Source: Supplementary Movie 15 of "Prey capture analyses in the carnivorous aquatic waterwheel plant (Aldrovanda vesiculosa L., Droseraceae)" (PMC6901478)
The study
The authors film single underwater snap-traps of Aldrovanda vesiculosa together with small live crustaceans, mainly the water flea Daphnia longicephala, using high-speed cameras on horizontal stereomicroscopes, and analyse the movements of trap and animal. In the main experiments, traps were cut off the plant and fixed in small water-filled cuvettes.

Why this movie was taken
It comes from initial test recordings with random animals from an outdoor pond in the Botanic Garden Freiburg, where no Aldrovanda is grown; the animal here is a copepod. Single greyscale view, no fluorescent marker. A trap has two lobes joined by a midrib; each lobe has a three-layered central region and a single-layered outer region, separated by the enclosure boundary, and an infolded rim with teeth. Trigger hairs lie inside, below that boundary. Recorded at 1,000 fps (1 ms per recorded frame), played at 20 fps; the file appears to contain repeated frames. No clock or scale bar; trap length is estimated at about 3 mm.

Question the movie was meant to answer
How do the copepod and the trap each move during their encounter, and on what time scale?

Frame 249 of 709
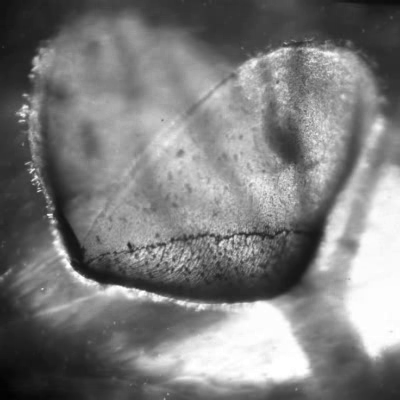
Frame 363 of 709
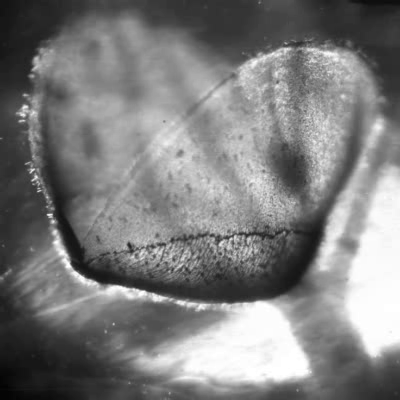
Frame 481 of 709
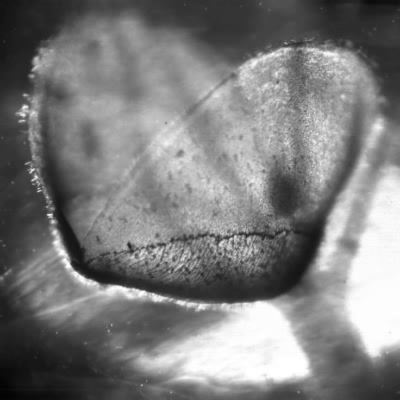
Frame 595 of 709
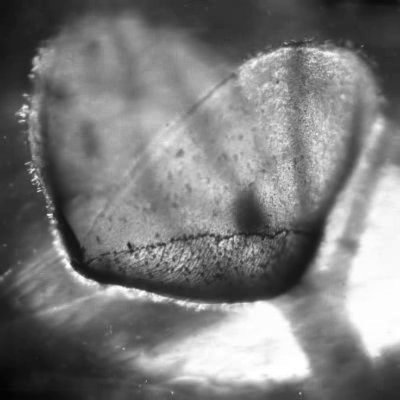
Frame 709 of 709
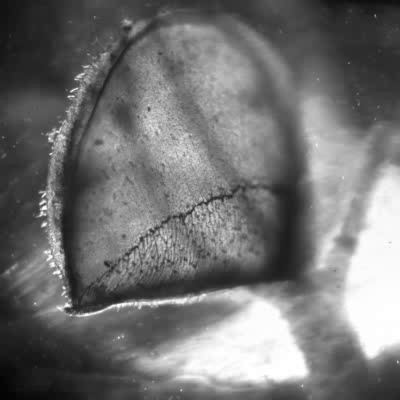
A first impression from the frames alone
The copepod bolts a few milliseconds after the trap starts to close and gets out of a half-closed trap. The trap first moves near frame 653 and the copepod stays put until about frame 657. It is at the far rim by frame 668, while the projected gap is still a little over half its resting width, and it is gone by frame 677. The order (trap first, animal second) and the escape are seen. That flow or wall movement from the closing lobes alarmed the animal is inference, supported by known flow-evoked escapes in other copepods. If so, the closing stroke itself warns the prey, and capture depends on closure outrunning an escape reflex.

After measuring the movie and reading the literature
Copepod bolts out of an already closing trap
In one filmed event, a small crustacean sitting inside an underwater snap-trap shot out a few thousandths of a second after the trap started to shut; the paper that published the film already reports this escape and its 5 ms reaction time.

What is missing comes first: this is one copepod event in one movie (1 of 1), with no flow measurement, no depth view to exclude touch, and only every second file frame decoded. The order of events is seen; the cause is not.

A copepod hops down into an open Aldrovanda trap and stops beside the enclosure boundary. Its last hop, at 623-637, may have touched the trigger hairs; contact cannot be seen. It then sits almost still, at most about 0.3 px per kept step from 645 to 653, while whole-image flicker at 643-647 gives a false impression of activity.

The trap starts first. Averaged over six lobe patches, displacement is 0.25 px at frame 653, over thirteen times the noise SD. Smaller values at 647-651 rise together but are no larger than the largest earlier excursion. The animal's own shape and position first change clearly between 655 and 657, and by 661 it moves 27 px per two frames, about twice its largest ordinary hop step, 12.7 px. Later steps look larger still but include unfolding of the body. The head crosses the far rim at 669 with about three quarters of the projected gap left; the body is outside by 673 with a little over half left. The lag is 2-6 file frames; the paper's 57 ms closure and 16 ms escape suggest about 1 ms per frame (inference).

Swimming is better supported than ejection. The near lobe also moves left, but the animal travels about five times as far as the lobe edge and extends its body and limbs. An escape evoked by closure is the best reading. Water deformation is a plausible stimulus from other work, but touch is not excluded. Daphnia in Movie 1 is carried by the closing lobes without a visible bolt (0 of 1 scored), agreeing with the paper's statement on Daphnia; it does not test the stimulus.

The paper already reports the essentials: active escape of the copepod in Movie S15, reaction time 5 ms, exit in 16 ms, closure 57 ms, a slow trap, and a call to find the neuro-mechanical basis. The race between a strike and a copepod's delay is modelled for fish. What remains is the sub-pixel order, the contrast with routine hops in one animal, and an untested idea about the cue. Original frames with flow tracers, and a model trap closed at several speeds, would settle it. I score it low: a sound observation, already in the source paper.

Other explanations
1. Direct touch by the moving lobe or trigger hairs: not excluded; the animal overlaps the near lobe in a single projection. About 25% as the stimulus.
2. Spontaneous hop by coincidence: eight hop starts over about 500 frames make a hop within 6 frames roughly one in ten; the larger bolt makes it less likely. About 10%.
3. Passive ejection by lobe or outflow: the near lobe does move left with the animal, and outflow was not measured. Against it: the animal covers about 5 times the lobe edge's distance, moves up and out over the far rim, and its limbs and body extend. About 5% as the whole cause; help from outflow is possible.
4. One earlier event driving both: the hop at 623-637 ended about 16 frames before onset and may have triggered the trap, but contact is not visible and it would not explain a second, faster bolt. About 5%.
5. Visual or shadow cue: not tested; the short lag makes it unlikely (inference).

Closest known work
PMC6901478 (opened): nearest; same movie, same escape, same lag. Left as new: only the sub-pixel onset order, the comparison with earlier hops in one animal, and the untested flow idea.
PMC9626256 (opened, passages): model of larval fish strikes in which water deformation triggers a copepod's escape after a 3 ms delay and capture depends on beating it; same race, animal predator.
PMC13725759 (opened, passages): harpacticoid escapes from localized suction at about 5 per s; same reflex, no plant.
PMC7671111 (opened, passages): copepods are found captured in Aldrovanda traps, so escape is not general; no kinematics.
PMC5431978 (abstract only): Utricularia captures Ceriodaphnia within 9 ms on average.

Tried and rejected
Phase correlation failed on the library version; replaced by Lucas-Kanade tracking. Whole-frame difference peaks at 643-647 looked like animal movement but are global flicker. Search for frame repeats in background noise gave no clear pattern. Blob tracking after 669 jumps to lobe marks and was discarded. Patch tracking after about 661 loses correlation and was not used. My earlier statement that the animal moved opposite to or across the lobe was too strong: the near lobe also moves left. Flow from drifting particles was not attempted.

